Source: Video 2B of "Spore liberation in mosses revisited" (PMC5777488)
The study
The authors film how the outer peristome teeth, at the mouth of the spore capsule of the moss Brachythecium populeum, respond to wetting and drying, and relate this to tooth anatomy. Each outer tooth has two layers, an outer and an inner one.

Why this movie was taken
It is part of the basic description of single-tooth movement. All inner teeth and all but one outer tooth were removed from a capsule, which was held with tweezers, wetted in distilled water, then taken out and filmed while drying in room air (about 25 °C, 39.5 % relative humidity). Two clips cover drying; this is the second, later one. Single panel, side view, stereomicroscope with high-speed camera, incident light, greyscale, no stain or marker. Recorded at 1000 frames per second with every seventh image stored; shown in real time, the phase lasting about 20.65 s. Many frames are repeats. No clock or scale bar; outer teeth average 306 µm long. The paper's matching figure has the capsule interior right of the tooth; the movie's orientation is not stated.

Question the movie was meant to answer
Does the shape or position of a single outer tooth change during the later part of drying, and if so, where along the tooth and how?

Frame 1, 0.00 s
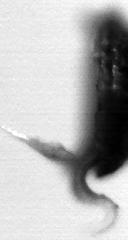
The peristome tooth is dead tissue: a tapering strip of cell-wall remnants from two neighbouring cell layers, joined face to face and anchored on the capsule rim. It has no living motor. Walls swell with water and shrink as they dry, and if one layer shrinks more, or sooner, than the other, the strip bends toward that layer. In mosses with fully developed double peristomes, including other Brachythecium species, wet teeth close over the mouth and drying opens them (PMC6303758). With the inner teeth and neighbouring outer teeth removed, any bending should mainly reflect water loss from the tooth's own layers.

The capsule lies on its side, its mouth facing the way the tooth tip curls, and the tooth stands on the lower rim. In the earlier clip the wet tooth was held across that mouth by water, then swung outward, so here it starts wide open. It is S-shaped: the thick basal part is bent back around the rim, concave toward the outer capsule wall, while the thin distal part curls inward. Opposite curvatures mean that the balance between the layers differs along the tooth. Whether the outward bend lasts is the test. A second, blurred strip overlaps the sharp one, perhaps the other half of a split tooth or an overlooked neighbour. A separate strip with a bright tip projects on the mouth side, probably leftover peristome or rim tissue.

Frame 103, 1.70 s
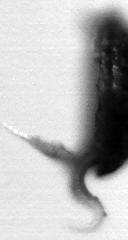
The basal half of the tooth is unbending as it dries, so the tooth, having opened wide, is now coming back in toward the mouth. The bend that is concave toward the outer capsule wall opens, and the part beyond it swings forward past the rim, by about 20° around the base (12° per second), while the attachment at the rim barely moves. So the bending is spread through the lower to middle tooth, rather than being a hinge at the rim. The mouth-facing layer, presumably the inner one, is probably now shortening more than its partner; perhaps the outer layer dried first and caused the opening, and the inner layer is catching up, though no layer is resolved here.

The distal curl keeps nearly the same span and is mostly carried round by the movement below it. This fits a thin tip already close to its dry shape while the thicker base still loses water, though water content is not seen directly. The swing is smooth and steady, without a snap, as expected if gradual water loss from the walls sets the pace rather than sudden release of stored elastic energy.

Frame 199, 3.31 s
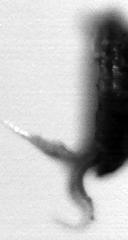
The lower to middle tooth is still straightening and returning inward as it dries, at an unchanged pace of about 12° per second, so the walls there probably still have water to lose. The start of the curl has turned by roughly another 20° around the base and now lies only about 10° behind the plane of the rim. Displacement is slight close to the rim and accumulates along the arch, again indicating distributed bending rather than a hinge.

The distal curl turns through about the same angle while keeping its span and shape, which strengthens the reading that it is passively carried. Its walls are probably near their dry dimensions, or their two layers now shrink in balance; the outline cannot distinguish these.

Straightening an arch that is concave toward the outer capsule wall requires its mouth-facing side to shorten relative to the other, presumably through greater or later shrinkage of the inner layer. A shrinking water film at the base could also move the tooth, but no film or sudden jump is visible.

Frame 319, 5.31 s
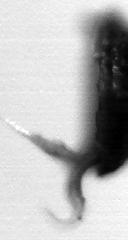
The tooth is still bending inward as it dries, and the start of its curl has now crossed the plane of the capsule rim. It turns by about 20° in 2 s, slightly slower than before, while the rim attachment stays nearly fixed. The tooth is thus leaving the bent-back posture and becoming erect. The slowing may mean that less water remains in the basal walls, though it is modest.

The lower arch keeps flattening but turns less than the middle part beyond it. Inward bending therefore adds up along the tooth and reaches at least the middle, so the mouth-facing layer is probably still shortening relative to its partner over that whole length.

The distal curl turns by nearly the same angle and its tip rises toward the mouth side. Its span is equal or slightly smaller, but the faint, blurred tip cannot show whether it tightens, so passive carrying remains the simpler reading. Steady motion without a jump makes release from a water film less likely.

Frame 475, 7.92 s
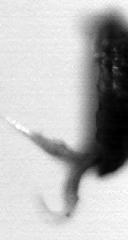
The tooth keeps bending inward as its walls dry, but more slowly. It turns by a little under 20° in 2.6 s, compared with about 20° in the previous 2 s. This strengthens the earlier hint of slowing, and probably means the basal and middle walls are nearing balance with the room air, so less water remains to drive unequal shrinkage. Stiffening of the drying walls could contribute too, and the outline cannot separate the two.

The tooth now leans forward of the rim plane by about 25°. The lower tooth turns somewhat less, and the rim attachment stays almost fixed, so inward bending still adds up along the tooth. The remaining outward bend is mostly confined close to the rim. The separate strip on the mouth side has also tilted by a few degrees the same way since the start, so the tissue it joins at the rim may be drying and shifting slightly too.

The distal curl turns by about 20°, its tip pointing back over the mouth side. Its span is at most slightly shorter, and its blurred end cannot reveal a small tightening, so it still appears mainly carried.

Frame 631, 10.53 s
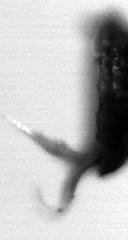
The tooth is still bending inward as its walls dry, and its slowing continues. It turns by roughly 14° in 2.6 s, against a little under 20° over the previous equal interval, yet the movement stays steady, without jump or reversal. This fits a diminishing loss of water from the walls as they approach balance with the room air, so the shrinkage difference between the two layers probably grows more slowly. The tooth has not reached its resting shape.

The lower tooth, nearly in the plane of the rim before, now leans forward of it by about 15°, while the rim attachment stays fixed. The outward bend next to the rim opens further but persists, so the mouth-facing layer is probably still shortening relative to its partner there.

The distal curl turns with the tooth and keeps its span, again consistent with passive carrying. Beside the in-focus curl a fainter one now separates, which shows that the two overlapping strips are not moving exactly together. The combined effect is to bring the tooth from fully bent back toward an erect posture at the edge of the mouth.

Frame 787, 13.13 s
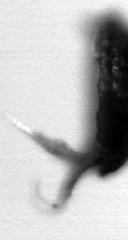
The tooth is still bending inward, but the drying walls now drive it more slowly. It turns by about 10° in 2.6 s, against roughly 14° over the previous equal interval, and the motion is continuous, without jump or pause. Successively smaller turns fit an approach to moisture balance with the room air, though wall stiffening remains possible. The tooth has still not come to rest.

The lower tooth tilts further forward of the rim while its attachment stays fixed, and the outward bend at the base opens again, though it persists next to the rim. The mouth-facing layer is therefore probably still shortening slightly relative to its partner, with the bending spread along the lower tooth.

The distal curl is mostly carried by the part supporting it, but toward the end of the interval its in-focus arc begins to narrow. The thin walls may be tightening the inward curl, or the curl may be turning partly out of view; the side view cannot separate these.

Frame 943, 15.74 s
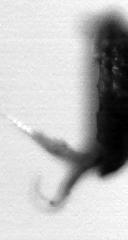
The tooth is still bending inward, but the drying walls now move it only slightly: it turns by about 5–6° in 2.6 s, against about 10° over the previous equal interval. The movement remains gradual and in one direction, with no snap or recoil. This continued decline fits walls approaching moisture balance with the room air, so that little further difference in shrinkage builds up between the two layers. Stiffening of the drying walls could still contribute, and the tooth is not yet fully at rest.

The lower tooth leans a little further forward while its rim attachment stays in place. The outward bend beside the rim changes very little and persists, so part of this curvature may belong to the nearly dry shape rather than to remaining water.

The distal curl is no longer just carried. The radius of its in-focus arc falls by roughly a fifth as its start moves inward faster than its far side. The thin distal walls are probably drawing the inward hook tighter, although a turn out of the viewing plane would look similar.

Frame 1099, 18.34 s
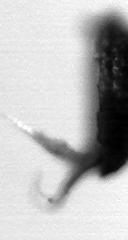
The tooth is still creeping inward, with its drying walls now close to rest: it turns by only about 4–5° in 2.6 s, against 5–6° over the previous equal interval. The turn is small but continuous and in one direction, which fits a long, declining tail of water loss, with the two layers adding little further difference in shrinkage. Complete moisture balance has not been shown.

The rim attachment stays put, and the outward bend next to it persists almost unchanged. This supports the suggestion that some of this curvature belongs to the dry shape.

The distal curl goes on narrowing: the bend at its start moves inward, yet its faint far side hardly moves, so the hook closes on itself. Its apparent radius is now roughly half of what it was at 10–12 s. The inward-facing side of the thin tip is probably still shortening while the base is almost still, though twisting of the tip remains possible because its end is blurred.

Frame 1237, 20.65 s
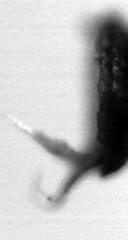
The tooth is still creeping inward, now barely, as its drying walls approach rest: it turns by only 2–3° in 2.3 s, about 1° per second, against 12° per second at the start. The drift remains in one direction. The two layers are probably close to moisture balance with the room air, although the movie ends before the tooth fully stops.

The outward bend next to the rim persists, so it is probably part of the nearly dry shape. The curl keeps its narrowed form with little further change, so its tightening has probably nearly ended as well.

Over the whole clip, the tooth came back from bent behind the rim to standing obliquely forward of it, its tip hooked inward. It did so mainly by unbending its lower to middle part, which carried the curl along; the curl itself narrowed only in the second half. The steady, decelerating motion supports unequal shrinkage of the two layers, with the mouth-facing one probably shortening more in this phase, but neither layer's water content nor its length was measured.

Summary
The outer peristome tooth is dead, two-layered wall tissue. Losing water probably shortens its layers unequally and so bends it, without living cells. At 0.00 s the tooth was wide open and S-shaped: its thick lower part was bent back around the capsule rim, concave toward the outer capsule wall, while its thin distal part curled inward. The lower to middle tooth then unbent, bringing the tooth back toward the mouth. The start of the curl crossed the plane of the rim between 3.31 and 5.31 s, and half of a total turn of about 110° was complete by roughly 5.2 s. The turning rate fell from about 12° per second in the first 3 s to about 1° per second at the end, still without full rest. The motion showed no snap or reversal, which fits water loss setting the pace. The distal curl was mainly carried along, then narrowed between about 12.5 and 18.5 s. A small outward bend persisted next to the rim. In effect, later drying reversed part of the earlier opening and left the tooth oblique, with an inward-hooked tip. The study's clip of an intact capsule shows the same sequence: teeth flip fully outward, then partly return.

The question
The movie answers where and how clearly, and why only partly. Both shape and position changed. The tooth straightened through its lower to middle part, with displacement building up along its length from a nearly fixed attachment, so bending was distributed and not hinged at the rim. The frames at 0.00, 3.31 and 10.53 s show this best, and those at 15.74 and 20.65 s show the slowing. The distal curl roughly kept its shape at first, then its in-focus arc fell to about half its radius; tightening is likely, but turning out of the viewing plane is not excluded. The direction implies that the mouth-facing side shortened relative to the outward-facing side, presumably by greater or later shrinkage of the inner layer, but neither layer was measured. Inward and outward are read from the companion clips, where the wet tooth lies across the mouth.

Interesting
1. Two overlapping strips move here, not clearly one. In the earlier clip they separate with clear background between them, and late in this clip a fainter second curl lies outside the sharp one. The strip carrying a dark spot starts at the convex edge of the blurred one and ends at its concave side. They may be halves of a split tooth or two neighbours; relative movement explains this without twisting, though twist is possible. Confidence that there are two strips is high, and low on what they are. Filming face-on, or sectioning the base, would test it.

2. Regions of one tooth act at different times: the base does most of its unbending early, while the curl narrows mainly after 12.5 s. The two regions may dry at different rates or have differently balanced layers. The difference in timing is fairly clear, its cause uncertain. Stepped humidity with full equilibration, and sections at several heights, would separate these.

3. Drying first opens this tooth and then brings it partly back. Faster drying of the outer layer followed by later shrinkage of the inner one could produce the reversal; confidence in this cause is moderate. Wetting or drying one face at a time, and tracking curvature at several humidities alongside stiffness measurements, would help.

